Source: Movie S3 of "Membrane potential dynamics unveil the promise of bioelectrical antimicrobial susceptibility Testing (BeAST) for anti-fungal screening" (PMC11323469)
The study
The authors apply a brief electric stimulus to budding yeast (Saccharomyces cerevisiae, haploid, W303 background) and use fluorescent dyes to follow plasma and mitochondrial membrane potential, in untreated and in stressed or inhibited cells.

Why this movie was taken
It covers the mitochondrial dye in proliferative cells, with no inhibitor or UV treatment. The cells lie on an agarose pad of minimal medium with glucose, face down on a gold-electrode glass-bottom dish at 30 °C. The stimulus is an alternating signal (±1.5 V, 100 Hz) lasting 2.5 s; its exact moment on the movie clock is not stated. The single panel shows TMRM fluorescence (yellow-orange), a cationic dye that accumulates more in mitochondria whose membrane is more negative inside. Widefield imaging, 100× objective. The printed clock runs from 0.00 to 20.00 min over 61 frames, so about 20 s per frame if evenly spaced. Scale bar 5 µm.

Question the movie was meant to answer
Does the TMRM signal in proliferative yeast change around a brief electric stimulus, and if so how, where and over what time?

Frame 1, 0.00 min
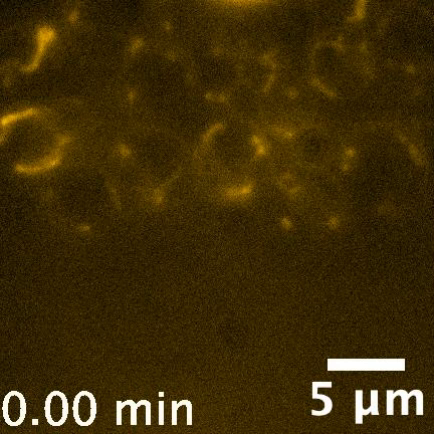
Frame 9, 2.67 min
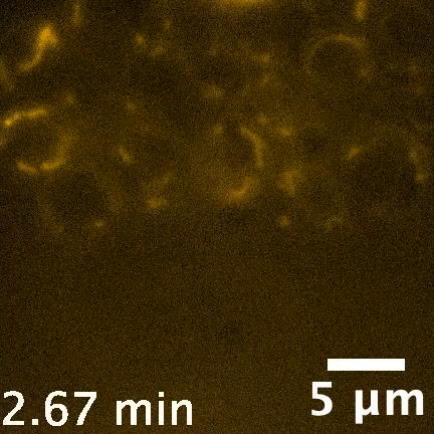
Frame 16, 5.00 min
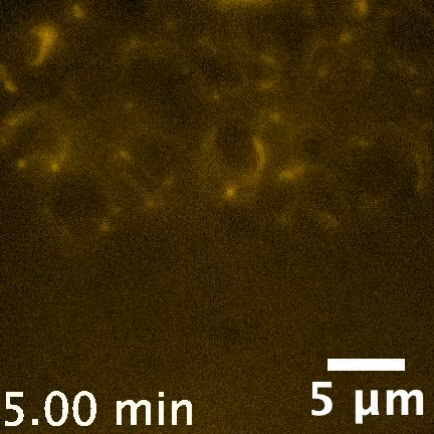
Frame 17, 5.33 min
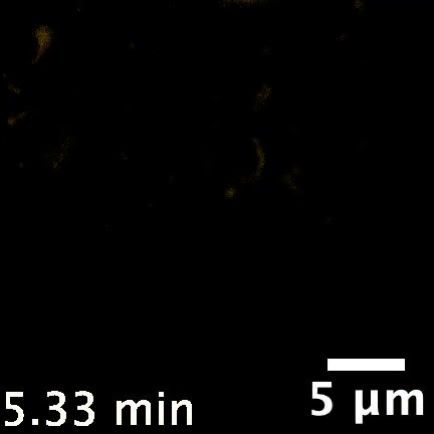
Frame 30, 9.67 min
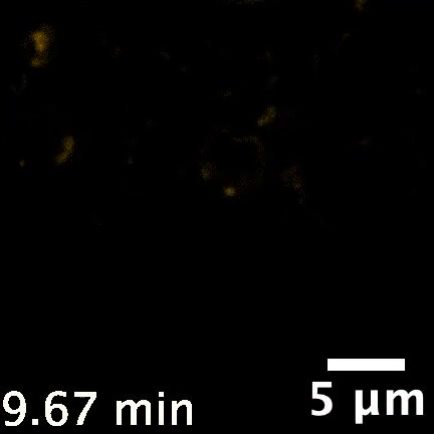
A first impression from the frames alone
The TMRM trend reverses: decline before the step, sustained rise after it, while the surroundings stay dark. Seen: from 0.00 to 5.00 min labelled tubules slowly dim against a steady cell-free glow. From about 6.00 min they brighten for 14 min without a plateau, while the cell-free region stays near black and gains only faint flecks late. Established: at fixed voltages the dye inside should scale with the dye outside. Inference: if the dark surroundings mean less free dye, mitochondria that gain TMRM from a poorer supply need a more negative inner membrane, a more negative plasma membrane, or both. The change would then be hyperpolarisation beyond recovery. If only the offset or the light path changed, the reversal of slope remains but its size is uncertain. Relief from bleaching or continued loading could also contribute.

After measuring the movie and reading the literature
Yeast mitochondrial dye drops, then slowly recovers
In one movie of yeast given a brief electric shock, the mitochondrial dye signal dims beforehand, falls abruptly, then climbs for about 14 minutes to around its starting level; the paper already plots the fall and recovery, and the movie cannot show whether the mitochondria end more charged than before.

The tests that would decide the cause, raw counts, a sham movie and a dye calibration, could not be run. What follows is one field of one movie, counted in 21 tiles rather than cells.

The observation stands. Before the step, mitochondrial tubules dim in 19 of 21 tiles and their contrast falls 38%, while the cell-free glow falls only 2%. Between 5.00 and 5.33 min the glow drops below the display floor, and the tubules lose more in the following frame. All 21 tiles then brighten to the end without a plateau. Clipping exaggerates the early rise but a floor at background level does not create it.

The stronger reading, hyperpolarisation beyond recovery, is untested, and the evidence is mixed. At 20 min 19 of 21 tiles exceed the frame just before the step, but only 13 of 21 exceed the first frame. Thin-tubule contrast ends at 0.94 of its start, while tile brightness, which includes haze, has a median ratio near 1.27. The excess depends on using a baseline that had been dimming, probably through bleaching or focus drift. The surroundings are also recovering from an unknown depth below the floor, with the same spatial profile as before (r = 0.97).

The source paper already plots the main result. Its TMRM trace falls to about 0.70 and returns to about 0.93; unstimulated cells stay flat, which argues against dye loading alone. UV-inhibited cells drop and recover alike without plasma-membrane hyperpolarisation, so the recovery needs no gain of potential specific to vital cells.

The paper does not appear to discuss the abrupt loss of cell-free light. The darkest region also dims at the step in both other proliferative movies, ThT and the anionic DiBAC. In DiBAC the right side lost more at first than the colony centre. This suggests a change in the medium or dish, followed by slow refilling, as part of the TMRM drop. Evidence against includes a bright DiBAC corner losing most, ThT losing more in bright areas in absolute units, and UV-treated TMRM cells dimming on an already black surround. True depolarisation and an optical change therefore remain possible. Known redistribution times of minutes and earlier care over electrolysis with this stimulus fit a dye-supply account without proving it.

The figure marks the shock near 1 min, the movie near 5 min; this is unresolved. What is left beyond the paper is a caution about baseline and background, not an established new biological effect.

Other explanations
1. Authors: mitochondrial depolarisation, then return to rest (about 30% as the sole cause). For: TMRM falls with CCCP (text); no-shock trace flat (Fig. S2); cells dim on a dark surround in Fig. S6. Against: cell-free glow is lost in the same frame, which depolarisation of cells does not explain.
2. First reader: hyperpolarisation beyond recovery (about 13%). For: 19 of 21 tiles above frame 16 and 13 of 21 above frame 1; surroundings still dark; ThT rises about threefold, read by the authors as plasma-membrane hyperpolarisation. Established: a more negative plasma membrane raises mitochondrial TMRM by itself. Against: top-hat 0.94 of frame 1; paper trace ends at 0.93; UV-inhibited cells recover alike without plasma-membrane hyperpolarisation. 13 of 21 is not distinguishable from half.
3. Exposure, gain, offset or focus change as main cause of the step (about 12%). For: exact zero background; ThT bright areas lose most in absolute units. Against: abrupt steps in 3 of 3 proliferative movies, close to the marked stimulus for DiBAC and ThT, uneven in DiBAC; a second loss in frame 18.
4. Pre-step decline alone: bleaching or focus drift probably explains it (about 75%). A 2% fall in glow against 38% in tubules fits bleaching of a confined pool. Against: Fig. S2 no-shock TMRM is flat for 20 min, and sharpness did not fall; but whole-cell I/I0 could hide it (inference: colony mean falls only 62.8 to 57.5 display units).

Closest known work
Nearest: PMC11323469 (the source, opened). Same drop and gradual recovery, read as depolarisation and return. Left over: pre-step tubule dimming and abrupt loss of cell-free glow, both technical rather than new biology.
PMC6511025 (passages opened): same stimulus in bacteria with ThT, applied after 10 exposures; MOPS cut tenfold 'to suppress electrolysis of the media'; not yeast.
PMC4942067 (passages opened): TMRM with a bis-oxonol plasma-membrane indicator in beta-cells; TMRM decay takes about 10 min to 90% equilibration after depolarisation, so slow traces are not potential directly; no shock.
PMC10679866 (passages opened): ThT follows TMRM in HeLa; light plus ThT depolarises mitochondria; no shock.
PMC12298307 (passages opened): yeast review, cationic dye accumulates mostly in mitochondria; cites the source.
PMC10627182 (passages opened): Nernst dyes and binding caveats.
PMC10532974 (abstract opening only): ThT and yeast plasma-membrane potential.

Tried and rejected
Rejected: a display floor near background level as cause of the reversal. Withdrawn from my first draft: that dim cell-free areas always lose most, and that gain or lamp change is ruled out; the bright DiBAC corner lost 42 units and ThT bright areas lost more in absolute units. Inconclusive: subtractive step (clear in 1 of 3 structures); hidden background level; late-frame scaling, slopes 1.2-2.8 with r 0.53-0.84; changed frame interval. Literature searches (titles and abstracts only) showed no report of yeast TMRM exceeding rest after a mild AC stimulus.

